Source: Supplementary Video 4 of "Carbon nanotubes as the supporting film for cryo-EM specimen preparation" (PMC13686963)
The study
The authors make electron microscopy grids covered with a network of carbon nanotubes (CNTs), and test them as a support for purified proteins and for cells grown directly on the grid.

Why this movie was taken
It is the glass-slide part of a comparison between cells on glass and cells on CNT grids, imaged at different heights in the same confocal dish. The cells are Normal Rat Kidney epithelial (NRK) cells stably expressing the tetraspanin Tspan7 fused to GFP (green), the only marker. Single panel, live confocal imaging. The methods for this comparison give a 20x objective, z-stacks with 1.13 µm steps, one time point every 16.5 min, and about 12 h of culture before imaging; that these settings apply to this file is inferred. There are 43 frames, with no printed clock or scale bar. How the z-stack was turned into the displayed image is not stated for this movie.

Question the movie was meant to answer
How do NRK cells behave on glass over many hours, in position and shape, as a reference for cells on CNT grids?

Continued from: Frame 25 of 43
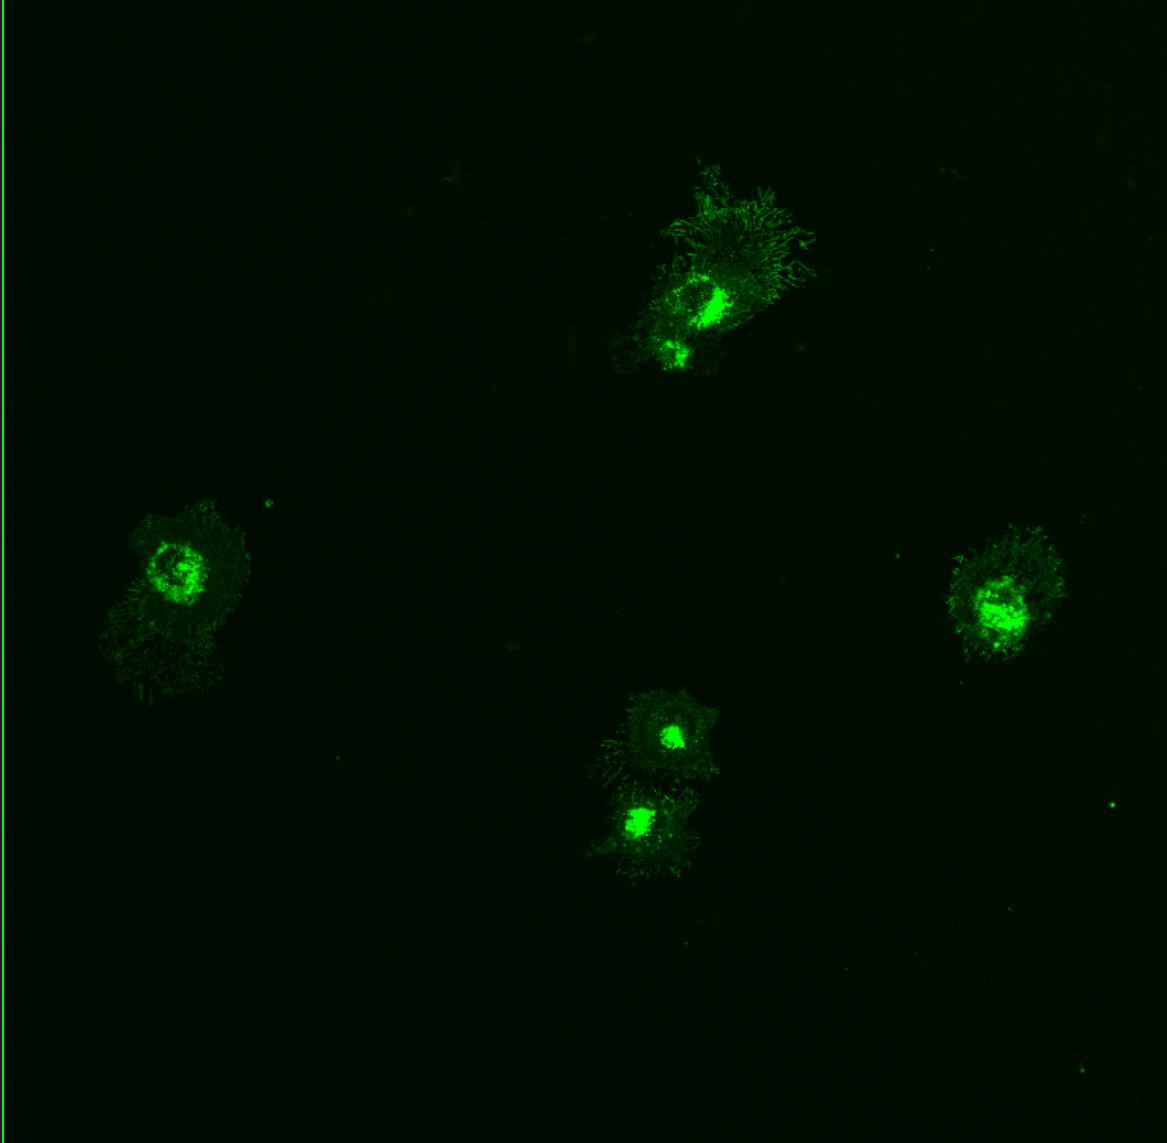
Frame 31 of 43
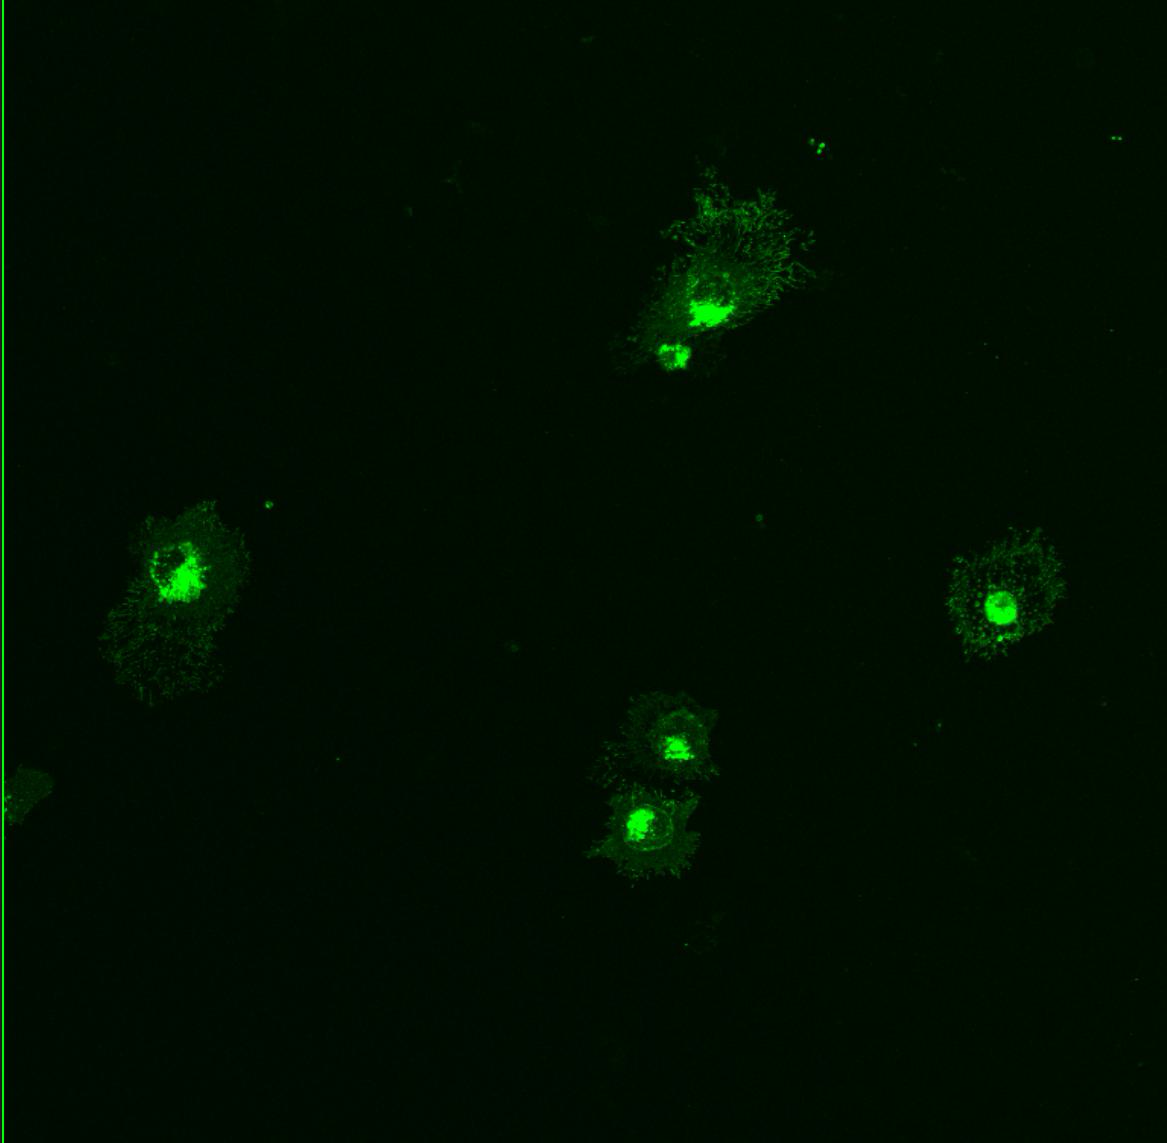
The right lone cell collapses further instead of respreading. Its ragged, punctate body persists to frame 27, then condenses over two to three frames into a smooth, densely Tspan7-labelled sphere of about half the area. Blobs left beside the sphere at frame 29 give way to scattered puncta, probably shed blebs or membrane fragments, while the outer fibre tips stay fixed, so the adhesions outlast the contraction. Without any division, blebbing followed by apoptotic shrinkage now seems likelier than mitosis, though Tspan7 alone cannot show death. The compact cell in the upper pair likewise fails to respread.

Its partner swings its internal Tspan7 around the nucleus to the side facing it, with little advance. The left cell gathers its perinuclear ring toward the rear fibres while its outline barely changes, so the turn I suggested has not developed. The lower pair stays anchored, with only small internal shifts.

A dim, smooth lobe pushes in steadily at the left edge from frame 28, probably the lamella of another crawling cell, so migration continues on this glass.

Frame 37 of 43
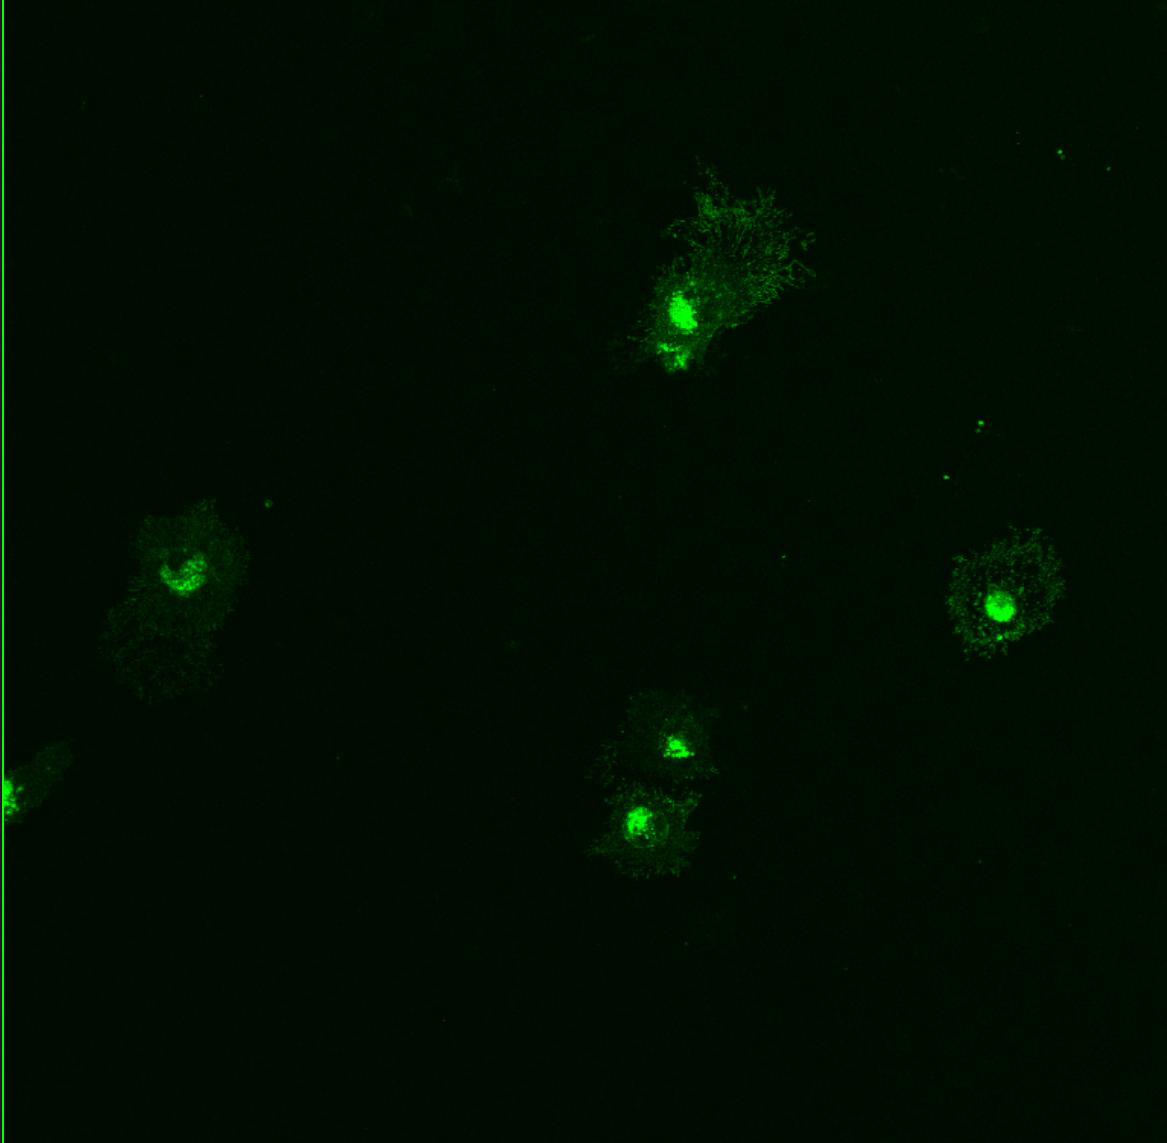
The upper cell of the upper pair rearranges around its nucleus. The nucleus slides toward its partner and past the Tspan7-rich membranes, which swing from its front to one flank by frame 34, probably moved by microtubule motors as actomyosin shifts the nucleus. The fibre tips behind stay fixed. The compact partner loses its tidy ring over frames 34 to 37 and becomes ragged patches under the advancing edge. It could be fragmenting, respreading weakly, or being overrun or engulfed by its neighbour; one membrane marker cannot separate these.

The cell at the left edge advances in bouts rather than steadily. Its lamella narrows, then stops gaining ground over frames 32 to 36; at frame 33 its margin is fringed with bright spikes, as if the sheet had drawn back, and by frame 34 it is smooth again. A new lobe then carries the tip forward by frame 37, and bright internal Tspan7, probably perinuclear, comes into view by frames 36 and 37.

The right cell remains a small sphere among fixed fibres, neither dividing nor respreading, which fits death or lasting arrest. The left cell and lower pair hold their outlines; their late dimming is probably focus, since the fixed spot beside the left cell fades too.

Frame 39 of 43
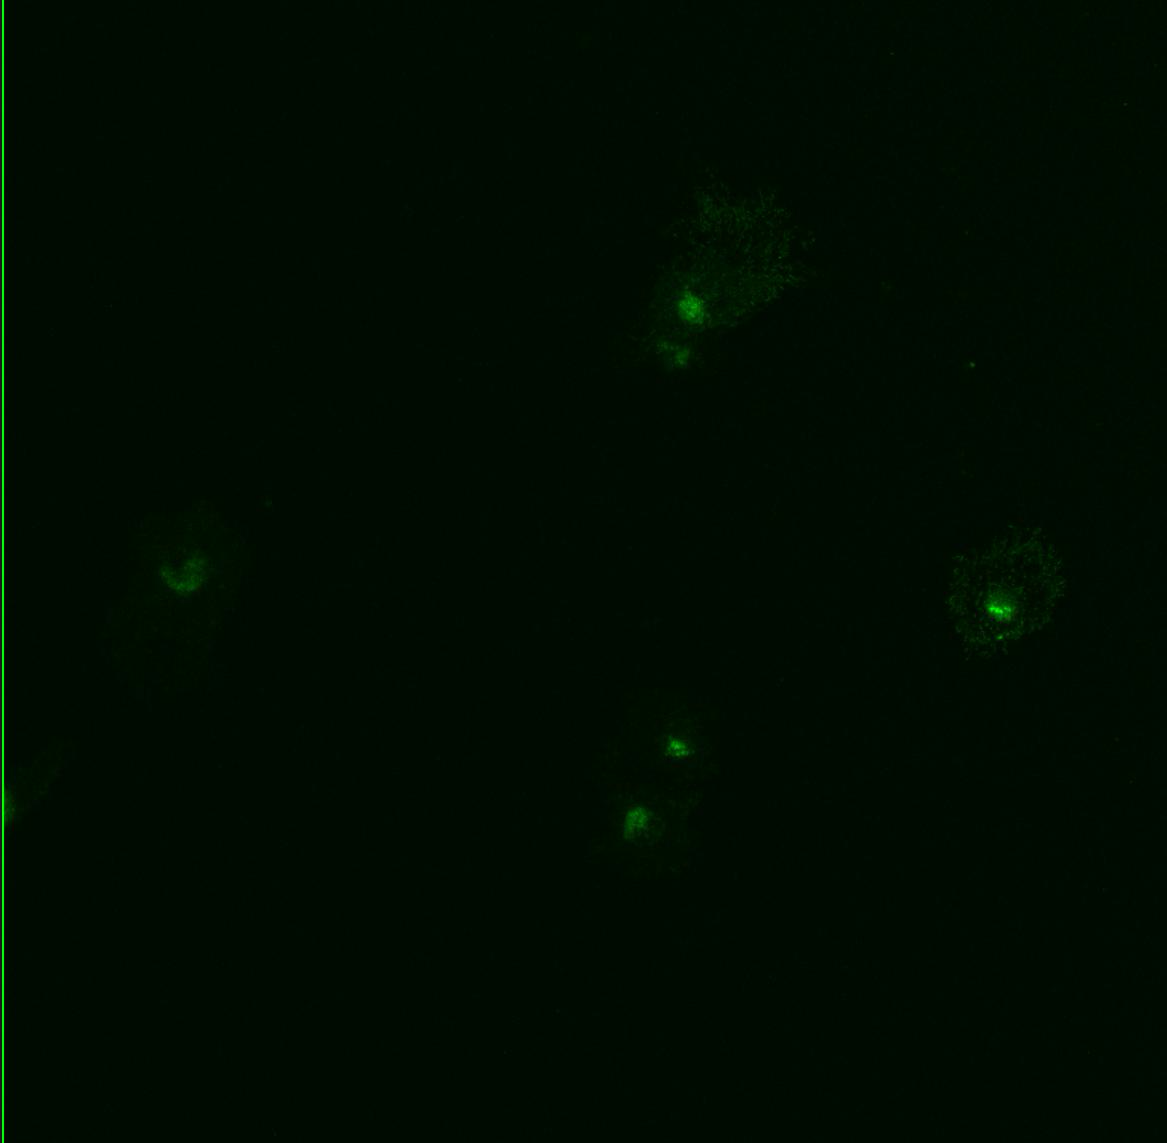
Most cells hold their positions and footprints; the clearest movement is at the left edge, where the crawling cell's bright internal Tspan7 slips back toward the field border while its outer footprint stays. That signal falls further than the other cells' perinuclear signal and its area shrinks, so it is probably retreating as well as dimming. Tspan7 dims in every cell over these two frames, most at the thin lamellae and on the left, while the fixed spot beside the left cell fades too. A focal plane drifting off a slightly tilted glass surface probably explains this better than loss of the protein, though the rest of the interval's biology is harder to judge.

The right cell's tethered fibres and puncta keep their places, so its old adhesions still hold. Its sphere, a nearly uniform ball before, now shows a short dense band of Tspan7 inside a fainter body. The band is probably clumped internal membrane revealed as the signal drops. It is not evidence of a metaphase plate, because Tspan7 marks membranes, and no daughters appear.

In the upper pair, the upper cell's internal Tspan7 shifts only slightly. The partner's remains stay as separate patches beside it, so complete engulfment is not evident.

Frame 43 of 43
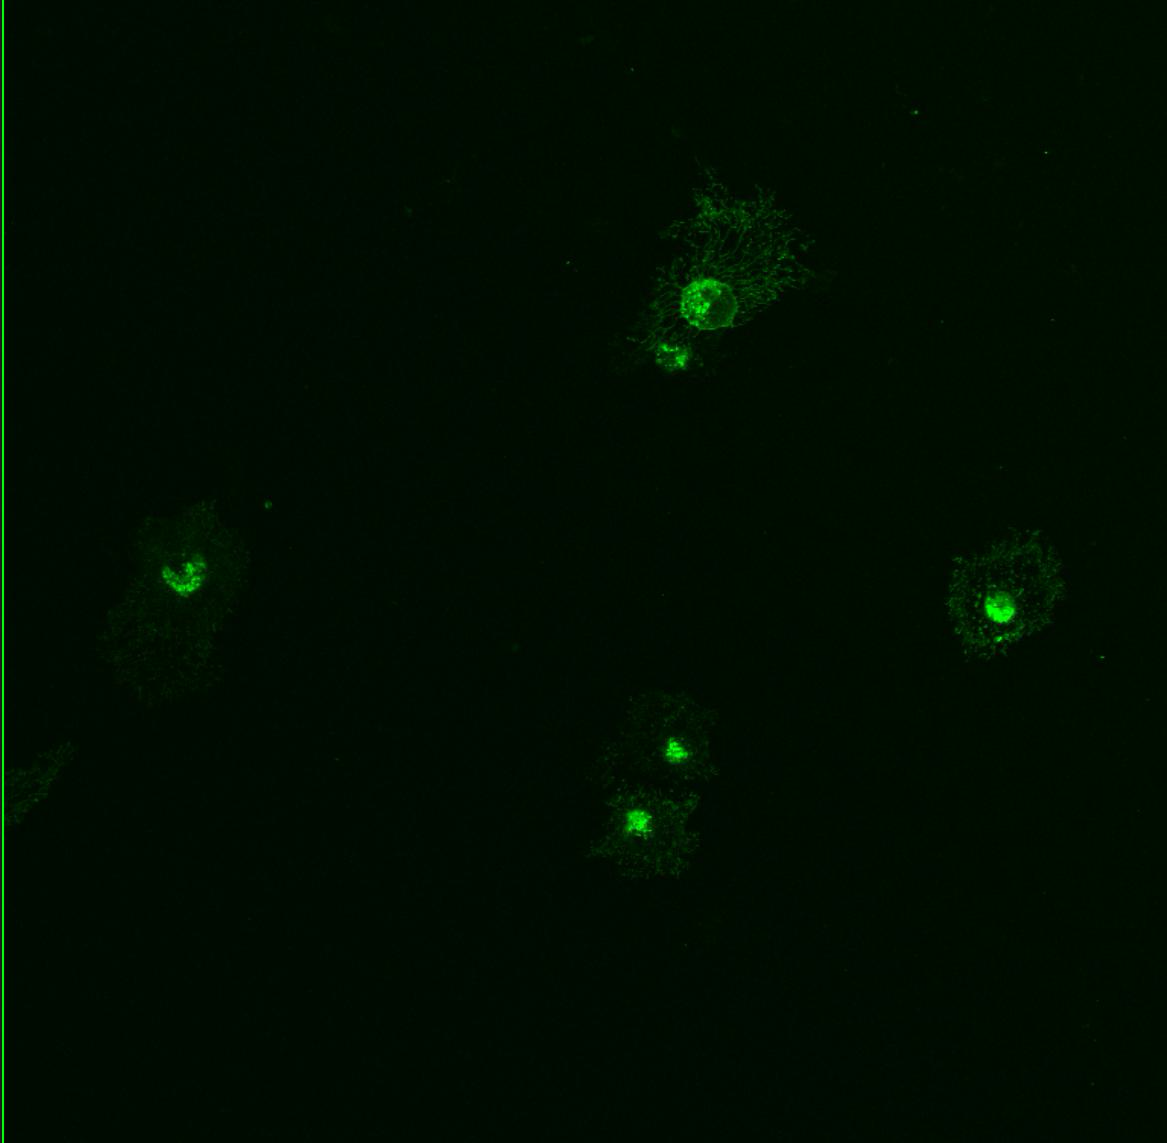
The upper cell of the upper pair rounds up while its adhesions hold. Its perinuclear Tspan7 is a diffuse mass through frame 41; by frame 42 a smooth, Tspan7-rimmed ball stands inside the old footprint, with radial fibres joining it to unmoved tips. This repeats the right lone cell's contraction, probably by actomyosin, leaving retraction fibres, and again the internal Tspan7 stays massed on one side. Mitotic entry or stress could explain it, and the movie ends before any furrow could decide. The poor focus before frame 42 may hide an earlier start. The partner's remains stay as a separate punctate cluster, again not engulfed.

Tspan7 returns in the lamellae and in the fixed spot together, supporting focal drift over protein loss. The right cell's band becomes part of a dense sphere again, still undivided.

The cell at the left edge has withdrawn: its bright internal Tspan7 is gone from frame 40, and when focus returns at frame 43 its former lamella is a network of fine fibres and puncta with dark gaps, not a smooth sheet. It has probably pulled back beyond the field, leaving retraction fibres on the glass. The left cell and lower pair stay anchored.

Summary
NRK cells on glass spread, grip through adhesions and crawl by advancing a lamella and pulling the body after it. Tspan7-rich retraction fibres are left behind, still anchored. Times assume the inferred 16.5 min interval.

The left cell polarised by frame 4 and crawled until about frames 12–14 (3–3.5 h), then stalled and slipped slightly back. In the upper pair, the lower cell spread early, collapsed abruptly with bleb-like lobes at frame 15 (about 4 h), partly respread, then rounded again by about frame 22 and shrank. Its partner moved its nucleus and internal membranes toward it over the fibres between them, then rounded up by frame 42 (about 11 h). The right cell contracted at frame 17 (about 4.5 h), turned ragged at frame 24 and condensed into a small sphere by about frames 29–30 (about 8 h), with no division; death is probable but unproven. After early spreading, the lower pair mainly rearranged internal Tspan7. Another cell's lamella entered at the left edge from frame 28, advanced in bouts and withdrew by frame 40, leaving a fibrous footprint. Fibre tips mostly stayed fixed to the end (about 11.5 h).

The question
This movie answers the question partly. On glass, the cells move little: the left and upper-pair cells shifted their bodies by roughly one to nearly two perinuclear-ring widths (frames 1, 14 and 24), while the right cell and lower pair had almost no net travel. Shape changes more than position. Cells start spread and fringed with fibres, some polarise (frame 8), and three contract inside old footprints (frames 15, 18 and 42). Most outer footprints are nearly unchanged at frame 43.

The reference is limited by few cells, an unstated z-display, late focal drift, and no scale bar. The companion CNT movie also shows cells that end as lasting, undivided balls, so long-lived rounding is not special to glass.

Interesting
First, retraction-fibre tips hold for hours after the cell body leaves or collapses. This could mean long-lived integrin adhesions that do not need the cell body nearby. I am confident of the persistence, not the mechanism. Imaging labelled integrin and paxillin, then blocking integrins, would test it.

Second, three cells contract and none is seen to divide, whereas on CNTs Tspan7 shows clear divisions in the first eight frames. The marker can therefore reveal division, and the two earlier glass cells probably did not enter a normal one. Rounding with retraction fibres also occurs in interphase cells that lose adhesion (PMC10165398). Apoptosis, mitotic arrest or light damage could explain these two; the last cell may be entering normal mitosis. I am unsure of the cause. A DNA marker, a caspase reporter and a lower light dose would separate these.

Third, perinuclear Tspan7 rings become compact caps or crescents in several cells, even without travel. This could reflect Golgi or endolysosomal clustering around the centrosome. I am moderately sure of the rearrangement, less so because signal and focus fall. Golgi, LAMP1 and centrosome markers, with nocodazole to remove microtubules, would test it.

